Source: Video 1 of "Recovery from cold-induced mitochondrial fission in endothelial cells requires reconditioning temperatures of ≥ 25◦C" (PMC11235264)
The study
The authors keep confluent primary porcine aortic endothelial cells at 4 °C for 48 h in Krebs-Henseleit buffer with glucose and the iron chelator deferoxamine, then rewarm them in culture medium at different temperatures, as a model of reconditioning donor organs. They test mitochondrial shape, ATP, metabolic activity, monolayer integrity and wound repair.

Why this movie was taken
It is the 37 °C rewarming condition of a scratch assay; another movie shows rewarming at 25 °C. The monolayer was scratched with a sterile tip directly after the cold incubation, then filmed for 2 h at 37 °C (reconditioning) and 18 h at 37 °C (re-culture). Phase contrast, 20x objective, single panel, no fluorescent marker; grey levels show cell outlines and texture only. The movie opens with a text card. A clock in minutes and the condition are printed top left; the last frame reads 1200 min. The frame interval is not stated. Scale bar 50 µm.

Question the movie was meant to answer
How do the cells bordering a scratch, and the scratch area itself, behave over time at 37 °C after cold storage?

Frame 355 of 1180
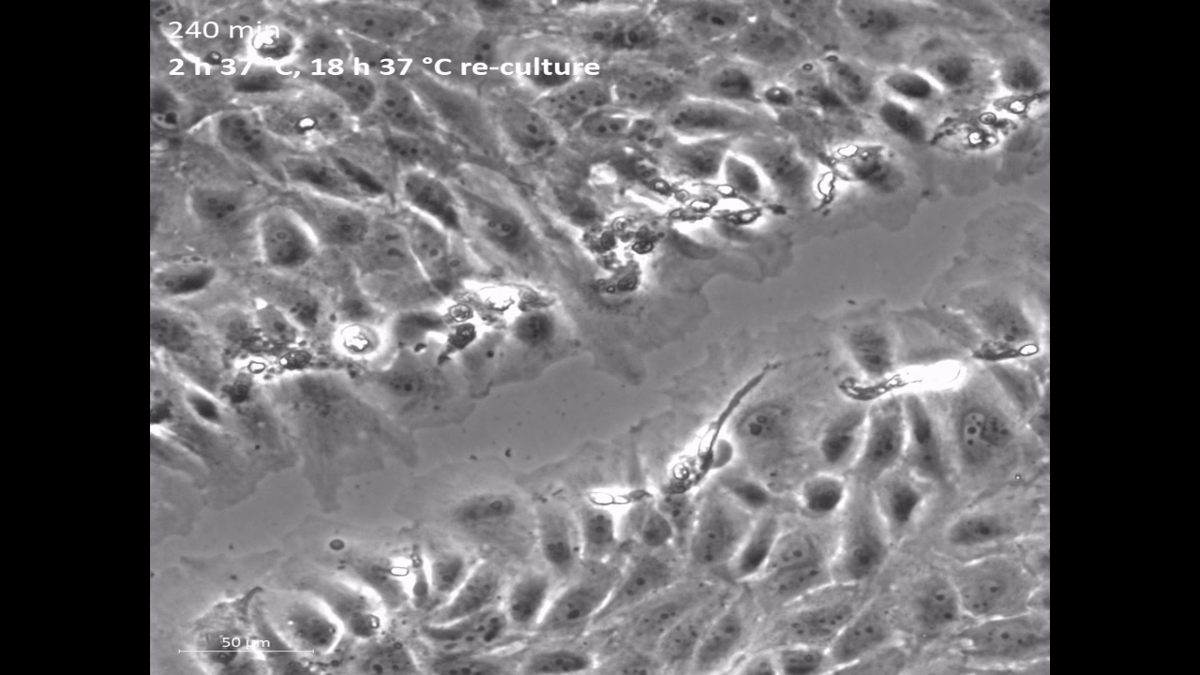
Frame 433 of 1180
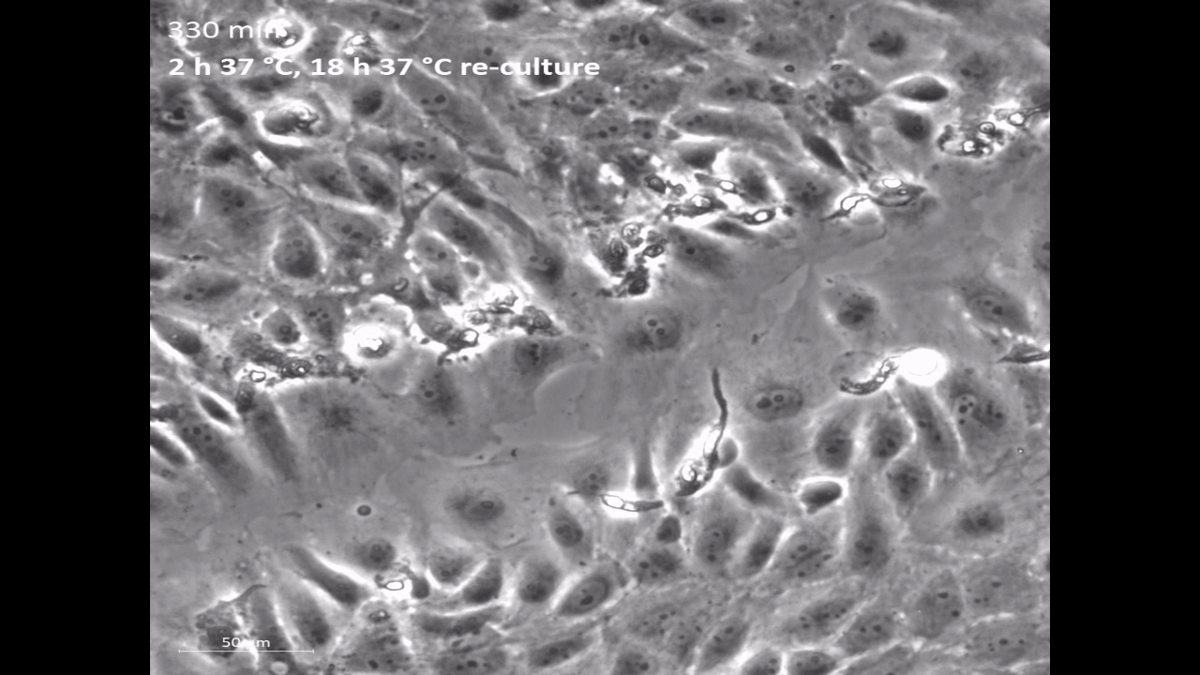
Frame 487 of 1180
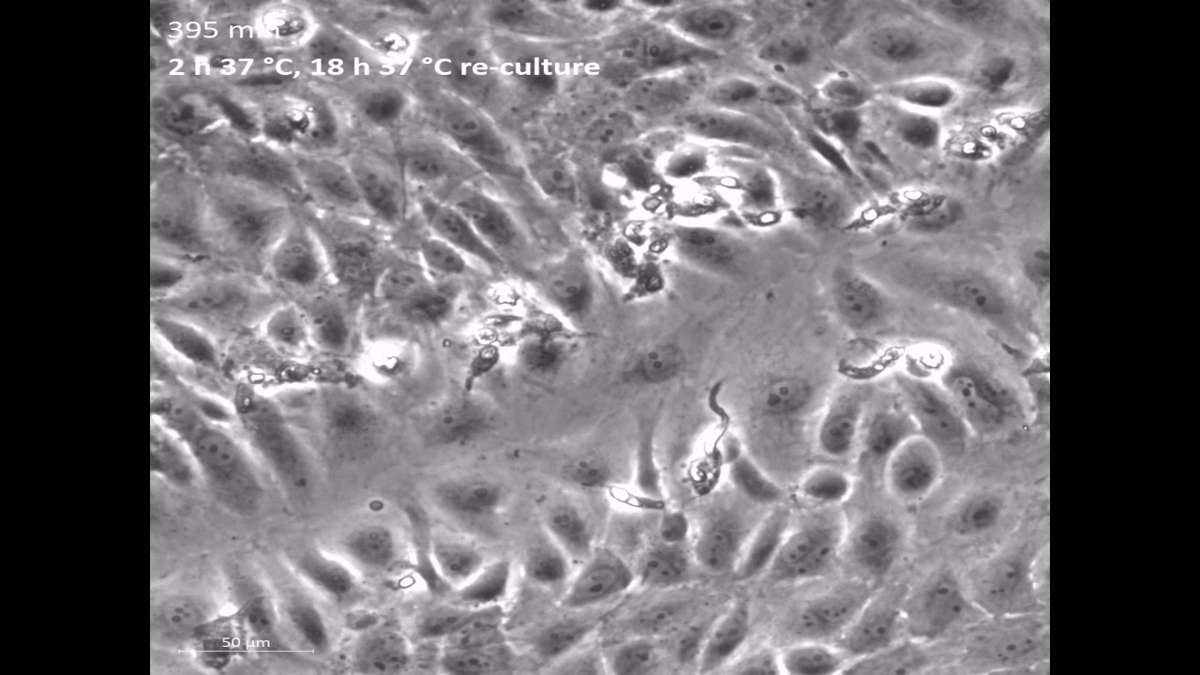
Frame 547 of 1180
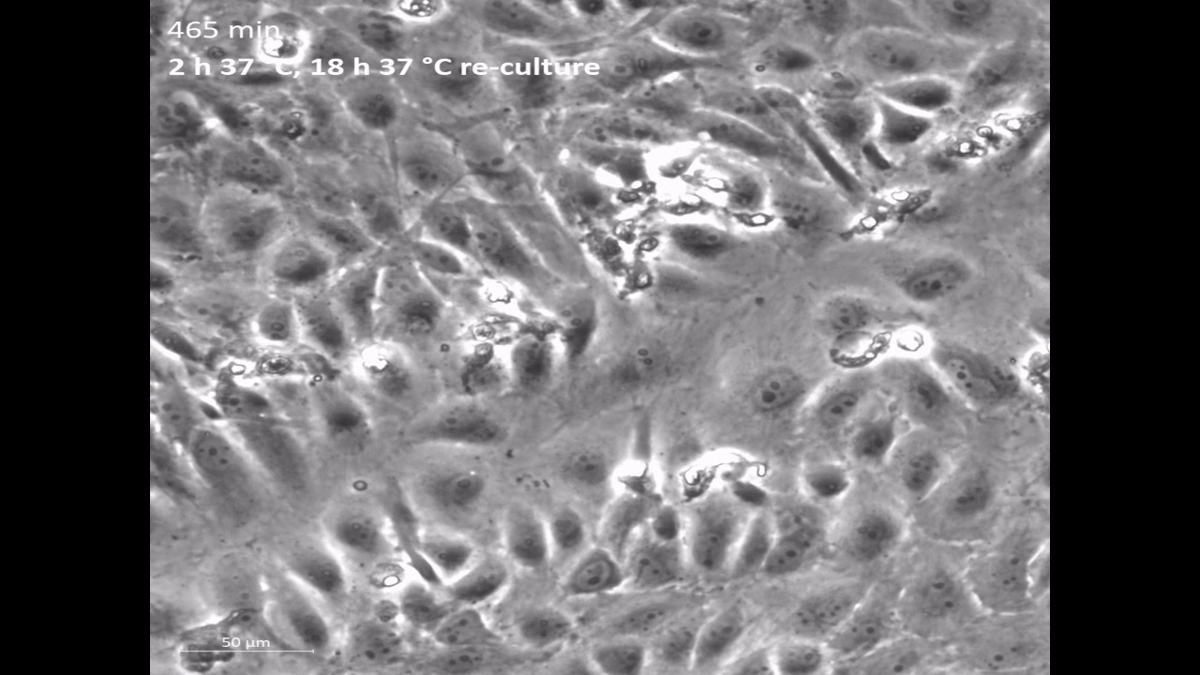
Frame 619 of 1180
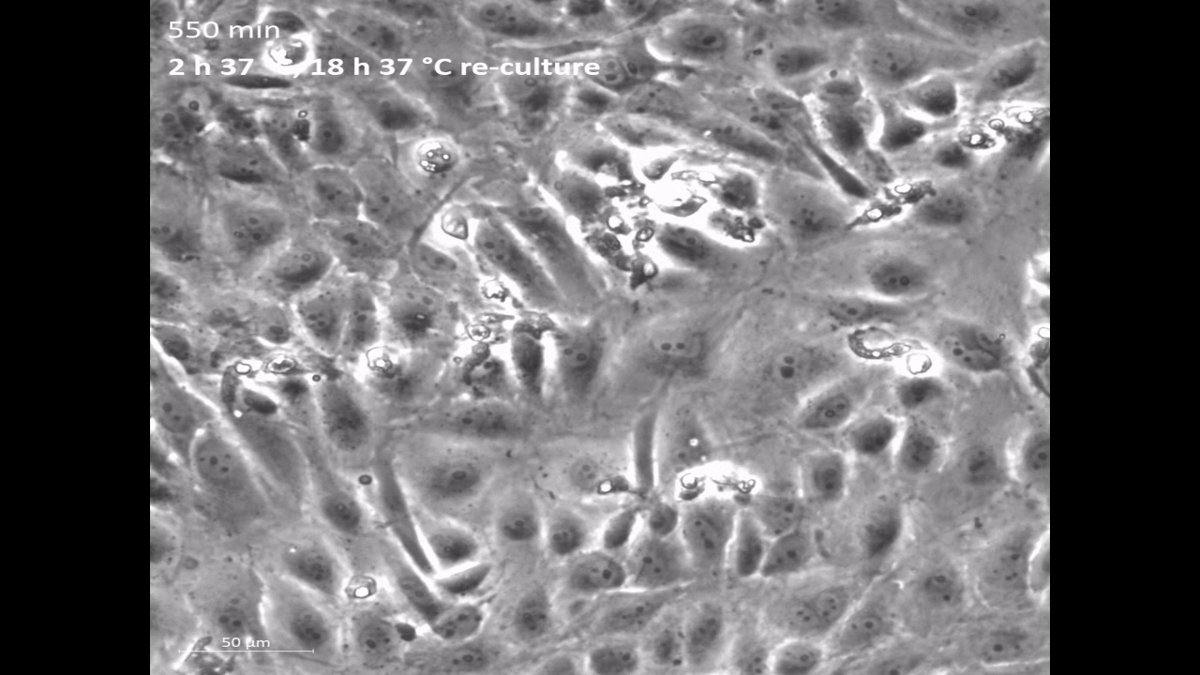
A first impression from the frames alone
The late contracted shape is largely confined to the repaired zone. By 800-1200 min, narrow, bright-edged cells cluster along the former wound, especially its upper border. Much of the lower sheet away from the cut, and of the upper sheet behind one end of the remnants, stays broad and flat. One focus or medium change should affect the field more evenly. The repaired area may therefore keep a local contractile state for many hours after contact, from lasting Rho/myosin activity, low density, immature junctions or debris. The earlier notes gave the time course but not this spatial restriction.

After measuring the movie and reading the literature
At 37 °C, bright-edged cells mark the healed strip
Twenty hours after a chilled blood-vessel cell layer was scratched and rewarmed at 37 °C, small bright-edged cells mark the healed strip while most cells farther away lie flat, but this is one field, and in the one other movie, rewarmed at 25 °C, bright-edged cells are almost everywhere.

What cannot be tested comes first: there is no myosin, junction or nuclear marker, no unchilled 20 h movie and no second 37 °C field. The one other movie does not repeat the pattern (0 of 1).

Within the 37 °C field the observation holds. The scratch closes by 6-7 h, yet at 20 h small bright-edged cells lie along the former wound and its upper border, while most of the sheets behind are flat with crisp nucleoli. At 1193 min, 46 of 56 wound cells and 26 of 35 border cells exceed the far-sheet 75th percentile of halo. Halo fraction is 20% in the wound and 27% at the upper border, against 9% and 6% in the far sheets, at three thresholds. Wound cell bodies are about half the far area; elongation differs only weakly, and the lower border is nearly flat by then. Far sheets do score high when cold-contracted at 0 min. Sharpness and background do not explain the pattern.

The proposed meaning is only partly supported. The upper border is bright from the start, carries debris, and loses much of its signal when debris neighbourhoods are excluded. The wound interior is flatter at 300-500 min and brightens later, so it is not a retained state. Sheets flow in and cell number rises, which suggested crowding. That test came out against crowding as the main cause: at equal spacing, wound halo is about four times the far value, and at 996 min the wound is no denser than the far upper sheet. Low density is not the late cause either. A tile regression gave debris as much weight as wound distance at most times. What is left is a local difference in cell spreading or thickness, cause unknown. Contractility and immature junctions are possible and untested.

In the 25 °C movie, late bright edges cover most of the field, and wound and far cells do not differ in rim or area; 21 of 46 wound cells exceed the far 75th percentile. Temperature, culture state and chance patchiness cannot be separated with one field each.

The paper reports scratch area, ruffles and early gap closure; Figs 4, 5 and 6 were opened and show no late shape by distance. The nearest work opened is healed oral epithelium that stays crowded after closure, then MDCK edge gradients and endothelial rounding beside thermal debris. I score it as a new case of a known kind: real in one field, of modest interest. Several fields per temperature with nuclear, VE-cadherin and phospho-myosin staining at 20 h would settle it.

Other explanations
Infilling and crowding: about 20% as main cause. FOR: both sheets flow in, +1.29 and -1.99 µm/h at 150-400 min, weaker to about 1000 min; detected centres in the wound rise from 35 to 61 (12.2 to 21.2 per 1e4 µm²) from 498 to 1193 min. AGAINST: at 996 min wound density (16.7) is no higher than the far upper sheet (17.4) while halo is about four times higher at matched spacing; within the wound halo does not follow spacing (rho -0.18, -0.09, 0.09, -0.04), and the 25 °C wound fills similarly with no late halo excess.
Low density or free space: AGAINST by the end, wound density is at or above the far sheets; could contribute before about 800 min; under 5%.
Debris alone: about 5% for the wound, substantial for the upper border.
Field-wide late re-contraction (medium, imaging stress): FOR, far upper halo at 25 °C rises from 17.8% to 25.5%; AGAINST at 37 °C, far sheets stay at 6-9%; about 7%.
Focus, illumination, registration: AGAINST; under 3%.
Chance patchiness of one field: cannot be excluded, about 15%; the far sheet reaches only about 100 µm from a border.

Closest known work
Nearest: PMC13265752 (opened, passages): healed mouse oral epithelium keeps crowded, compressed basal cells and leading-edge-like features after closure. Same: a closed zone stays distinct from intact tissue. Differs: stratified epithelium, weeks to months, in vivo. Left as new: the same kind of zone in one rewarmed endothelial culture, hours after contact.
PMC7591531 (opened, passages): MDCK cells near a free edge elongate, enlarge and exert more traction. Same edge-to-bulk gradient; open front and larger cells.
PMC3857248 (opened, passages): endothelial cells beside debris-bearing thermal injury become rounded and lose contacts. Same debris-neighbour rounding; different injury.
PMC3167843 (opened, passages): tension, free space and damage in epithelial denudation; cell lysate slows motion. No late shape map.
PMC8802553 (opened, keyword passages): same cells in the cold; no wound or shape hit for the words searched.
PMC4174518 (opened, passages): layer thickness during Caco-2 wound closure, not by distance.
PMC11235264 (opened, source): whole-sheet cold shape and recovery only.

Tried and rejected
My first reading, crowding as the main cause, was weakened by the matched-spacing test and withdrawn. Focus, illumination, drift. Debris as sole cause. Low density at the end. Aspect ratio as a strong marker (weak). In the earlier tile regression debris distance outweighed wound distance at 240-800 min and slightly at 1180 min (-4.5 against -3.5), and only at 1000 min did wound distance lead (-4.2 against -1.7); its debris mask was sparse and also marked printed text. First per-cell script failed, rerun. A check output was cut; the missing 25 °C rows were rerun.

